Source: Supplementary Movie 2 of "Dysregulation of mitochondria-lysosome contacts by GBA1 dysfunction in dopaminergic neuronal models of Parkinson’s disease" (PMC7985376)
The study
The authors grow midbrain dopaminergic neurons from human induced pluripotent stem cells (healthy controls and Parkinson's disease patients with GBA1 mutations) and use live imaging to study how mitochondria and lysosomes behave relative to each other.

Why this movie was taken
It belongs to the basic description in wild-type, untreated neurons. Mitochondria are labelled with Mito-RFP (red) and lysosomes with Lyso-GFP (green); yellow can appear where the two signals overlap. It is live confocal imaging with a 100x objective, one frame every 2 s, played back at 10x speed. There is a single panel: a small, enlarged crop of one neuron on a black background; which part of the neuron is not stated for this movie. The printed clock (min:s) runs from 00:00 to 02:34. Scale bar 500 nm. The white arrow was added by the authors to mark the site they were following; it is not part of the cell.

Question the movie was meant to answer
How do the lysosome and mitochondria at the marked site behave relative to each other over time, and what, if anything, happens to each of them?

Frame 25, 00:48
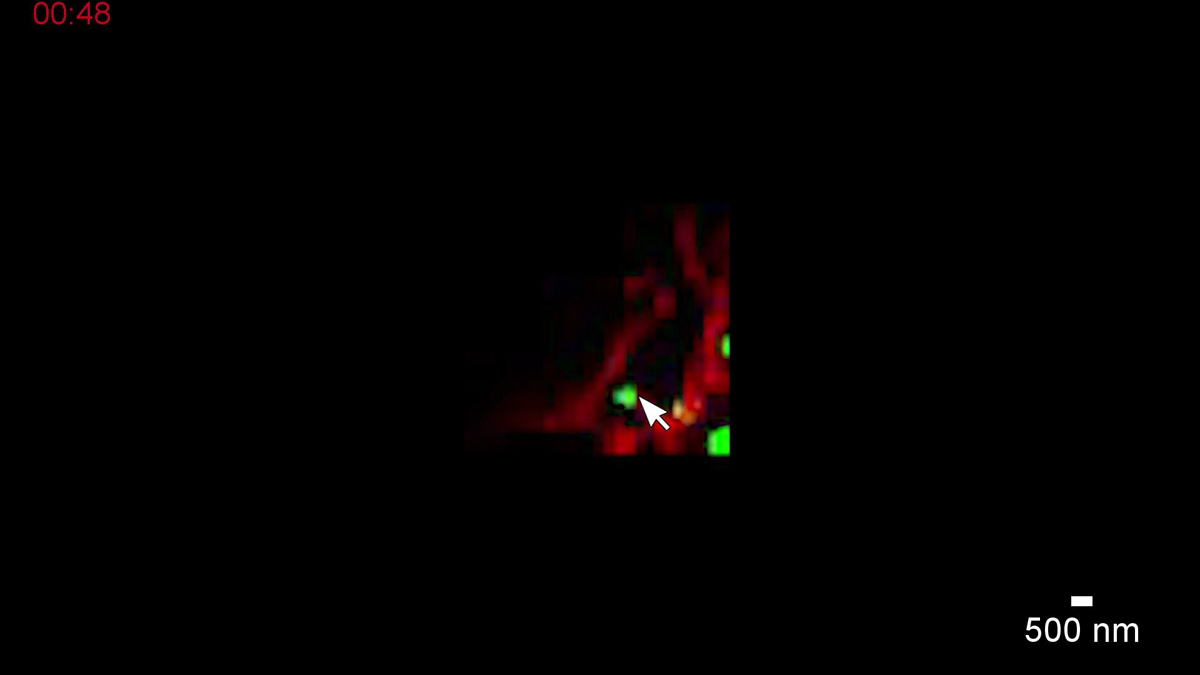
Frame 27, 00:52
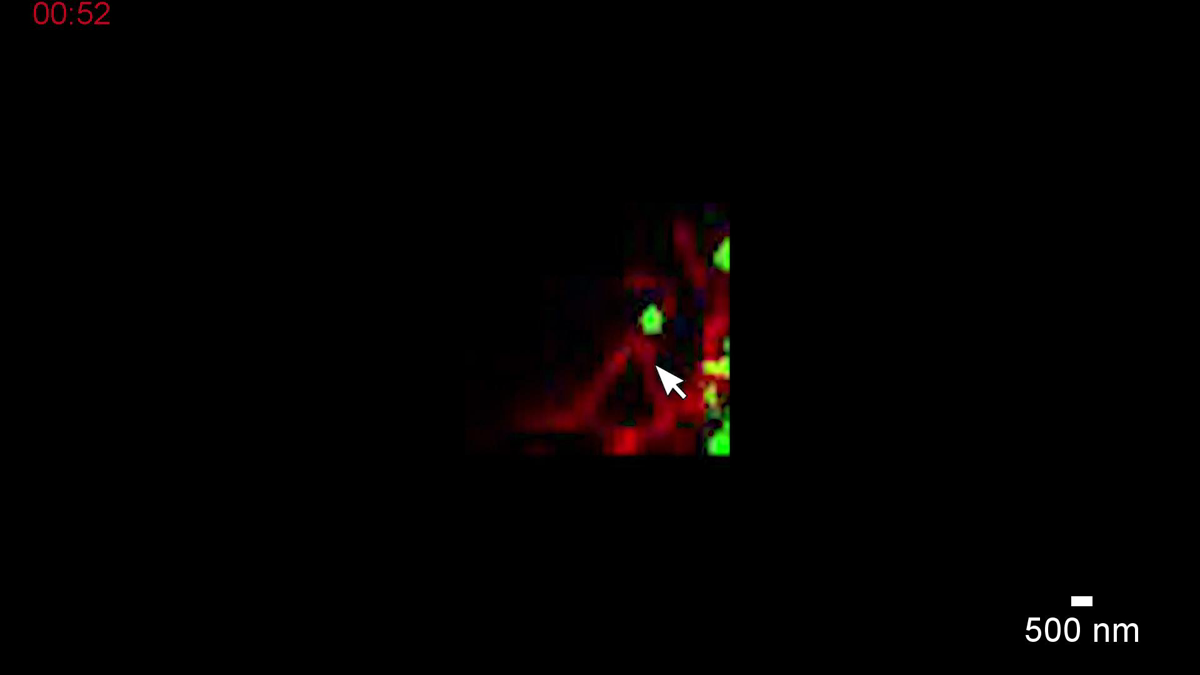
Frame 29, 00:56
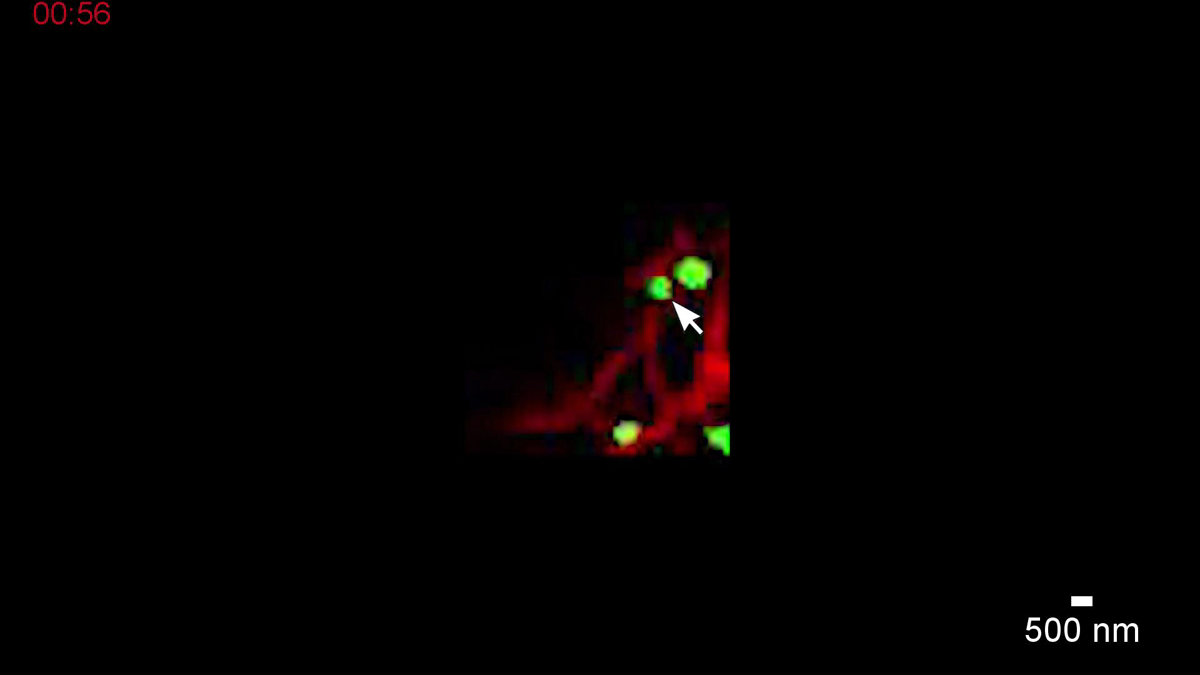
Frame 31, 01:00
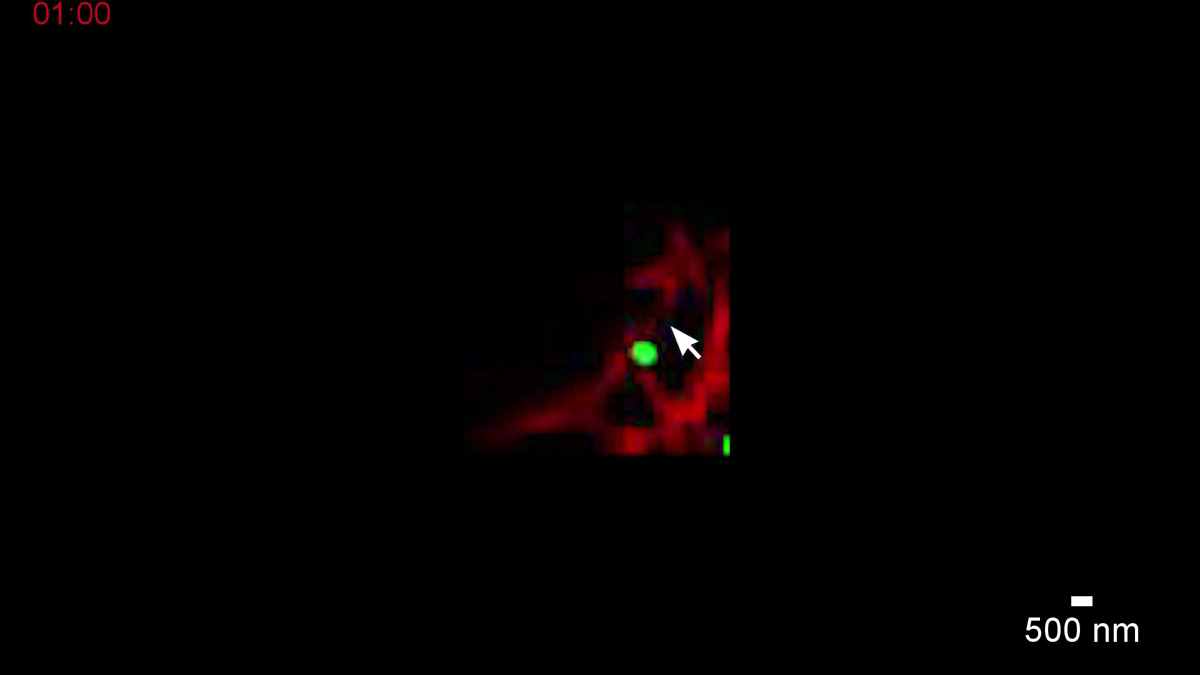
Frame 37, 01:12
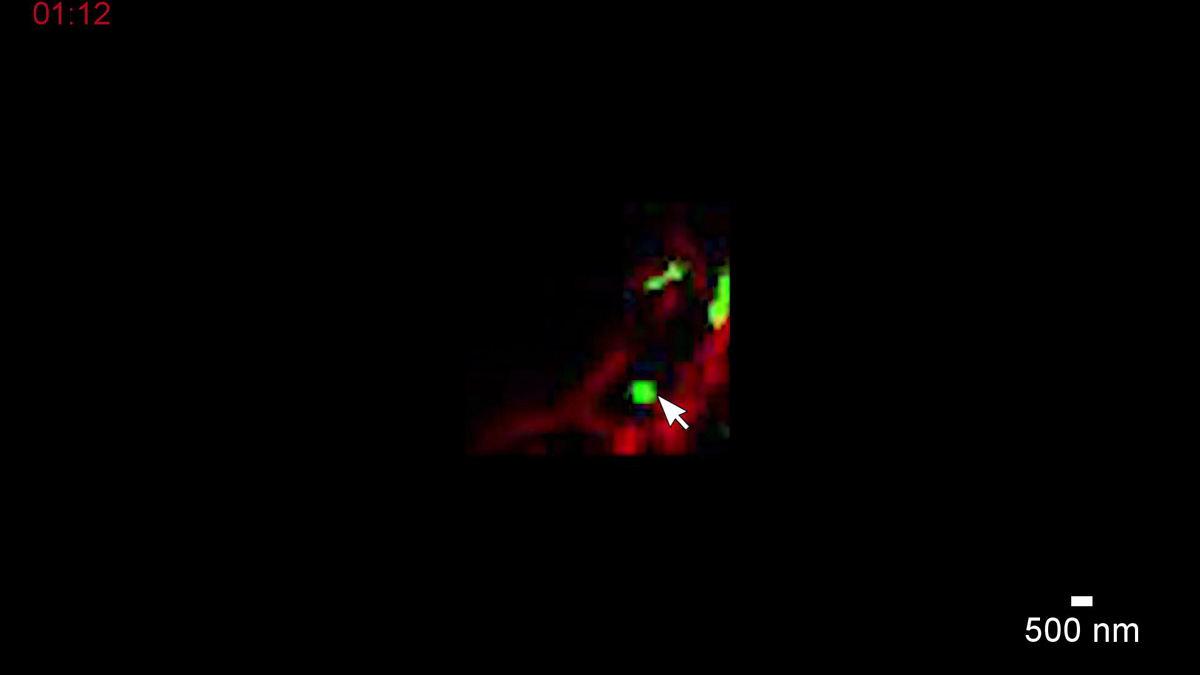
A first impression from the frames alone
The stalk parts beside the marked lysosome, and the lysosome and strand draw back together. Seen: a Mito-RFP strand appears with the lysosome's outward run (00:52). A stalk reaches the lysosome by 00:56 and is interrupted at 01:00, leaving a stem on the far-end piece. Over the next ~10 s the lysosome and strand withdraw in shrinking steps. Known: in other cells lysosomes mark many mitochondrial divisions, and tension can promote division. Inference: a lysosome tethered to a mitochondrial tip may put the tubule under tension, so the cut is followed by recoil. The order stretch, break, withdrawal is more specific than simple co-localisation. Weak bridging signal at 01:14–01:22 and continuity by 02:30 leave division unproven.

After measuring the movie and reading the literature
A lysosome and mitochondrial tubule extend, then retract
In one human neuron a lysosome ran outward twice with a thin mitochondrial strand appearing behind it, and both drew back each time; this may be ordinary extension and retrieval of a mitochondrial tubule, and the movie does not show that a cut was followed by elastic recoil.

The tests that a cut-and-recoil claim needs, continuity of the matrix before and after the gap, depth, and a fission marker, do not exist for this movie. My own reading also lacks a test of the physical link and of motors. All counts are from one lysosome.

That lysosome makes two trips away from a mitochondrial network and back. On both, a thin mitochondrial strand appears behind it and fades as it returns (2 of 2 cycles). On the second trip a red stalk lies below the lysosome, whose upper end rests by a far-end mitochondrion. At frame 31 the lysosome has dropped 1.6 um and stalk signal has fallen from about 120 to 62, then 43. Lysosome and strand then withdraw in steps of 1.61, 0.40, 0.14, 0.15, 0.13, 0.07 and 0.02 um. This much of the first reader's account is real.

The inference does not follow. The place of the supposed cut was as dim before the run (43-61, frames 22-26) as after it (37-62, frames 31-36), and the lysosome covers the only junction that matters in between. Slowing is not special to withdrawal: 4 of 4 movements decelerate, two of them outward, with time constants of 3.2 and 1.8 s outward against 3.5 and 2.2 s inward. The printed clock is doubtful too: Fig 1c panels match movie frames at about 1.5 times the printed interval, so frames were probably left out and step sizes cannot be trusted.

Some measurements go the other way. The weakest point between the two pieces was lower just after the second run (0.13-0.35) than before it (0.32-0.51), as division or thinning would give, though it recovered to 0.23-0.60 at frames 38-50. The low score while the stalk was present is biased by masking and is not used. Strand signal also returns later without a run.

I therefore put extension and retrieval of a tubule with a lysosome near its tip at about 0.55, and division somewhere in frames 18-31 at about 0.35. Division is what the authors claim: their movie description calls this a lysosome marking a mitochondrial division site. If it happened, the ring and shaft parting around frames 19-21, shown in Fig 1c at 12-14 s, is a better candidate than frame 31. The Results text describes only contact and untethering.

Pulling out of mitochondrial tubules, followed by retrieval or separation, is published in other cells (PMC10998583). None of five other movies sampled shows it. What is left as new is one compressed, single-plane example in a neuron.

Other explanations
1) Division at or near the lysosome, as the authors caption the movie. For: weaker link at frames 31-37; pieces look separate through much of frames 31-69; Fig 1c shows the ring apart from the shaft at 14 s. Against: no continuity shown before the frame-31 gap; score recovers at 38-50; Fig 1c at 50 s shows the stem nearly meeting the shaft tip. Division anywhere in frames 18-31: about 0.35; specifically at 30-31: about 0.15. No Drp1, ER or matrix-continuity test exists. 2) Tension, cut, elastic recoil: about 0.05. The kinetic signature is not specific (4 of 4 movements, including 2 outward) and frames are probably missing. 3) Focus or compression: single plane, block artefacts and masking contribute to gap and stalk contrast; about 0.25 as main cause of the 'break'. 4) Lysosome and strand moving independently on one track: about 0.2; not separable here. Rivals overlap.

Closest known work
Nearest, opened: PMC10998583. Thin mitochondrial tubules protrude under tensile force and either disconnect (19.5% of tubulations) or retrieve to the body; it cites pulling by motors or hitchhiked organelles. Same: extension, then retrieval or separation. Left as new here: only that one lysosome in a human neuron went out and back twice with such a strand. PMC8429648 (opened at keyword passages): lysosomes and ER mark division sites in HeLa cells; no withdrawal in those passages. PMC7985376: source paper, opened. Abstract only: PMC7478960 (KIF5B-driven tubulation), PMC11617631 (double-membrane tubes under tension), PMC9314359 (induced contacts cause fission). PMC6209448, tried as the original report of lysosome-marked fission, was not available.

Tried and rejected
Exponential fit as evidence of recoil: both outward runs fit as well. Fixed-corridor ridge kymograph: misses moving structure and the junction is masked. Weakest-link path: reads 0.8-1.0 at frames 15-18, where a continuous shaft is plain, so it can detect continuity; unusable where the lysosome masks the junction (19-20, 27-30) and where the far piece has faded (70-78). Clock check in Movie 1: inconclusive. Duplicate frames: only 1-2.

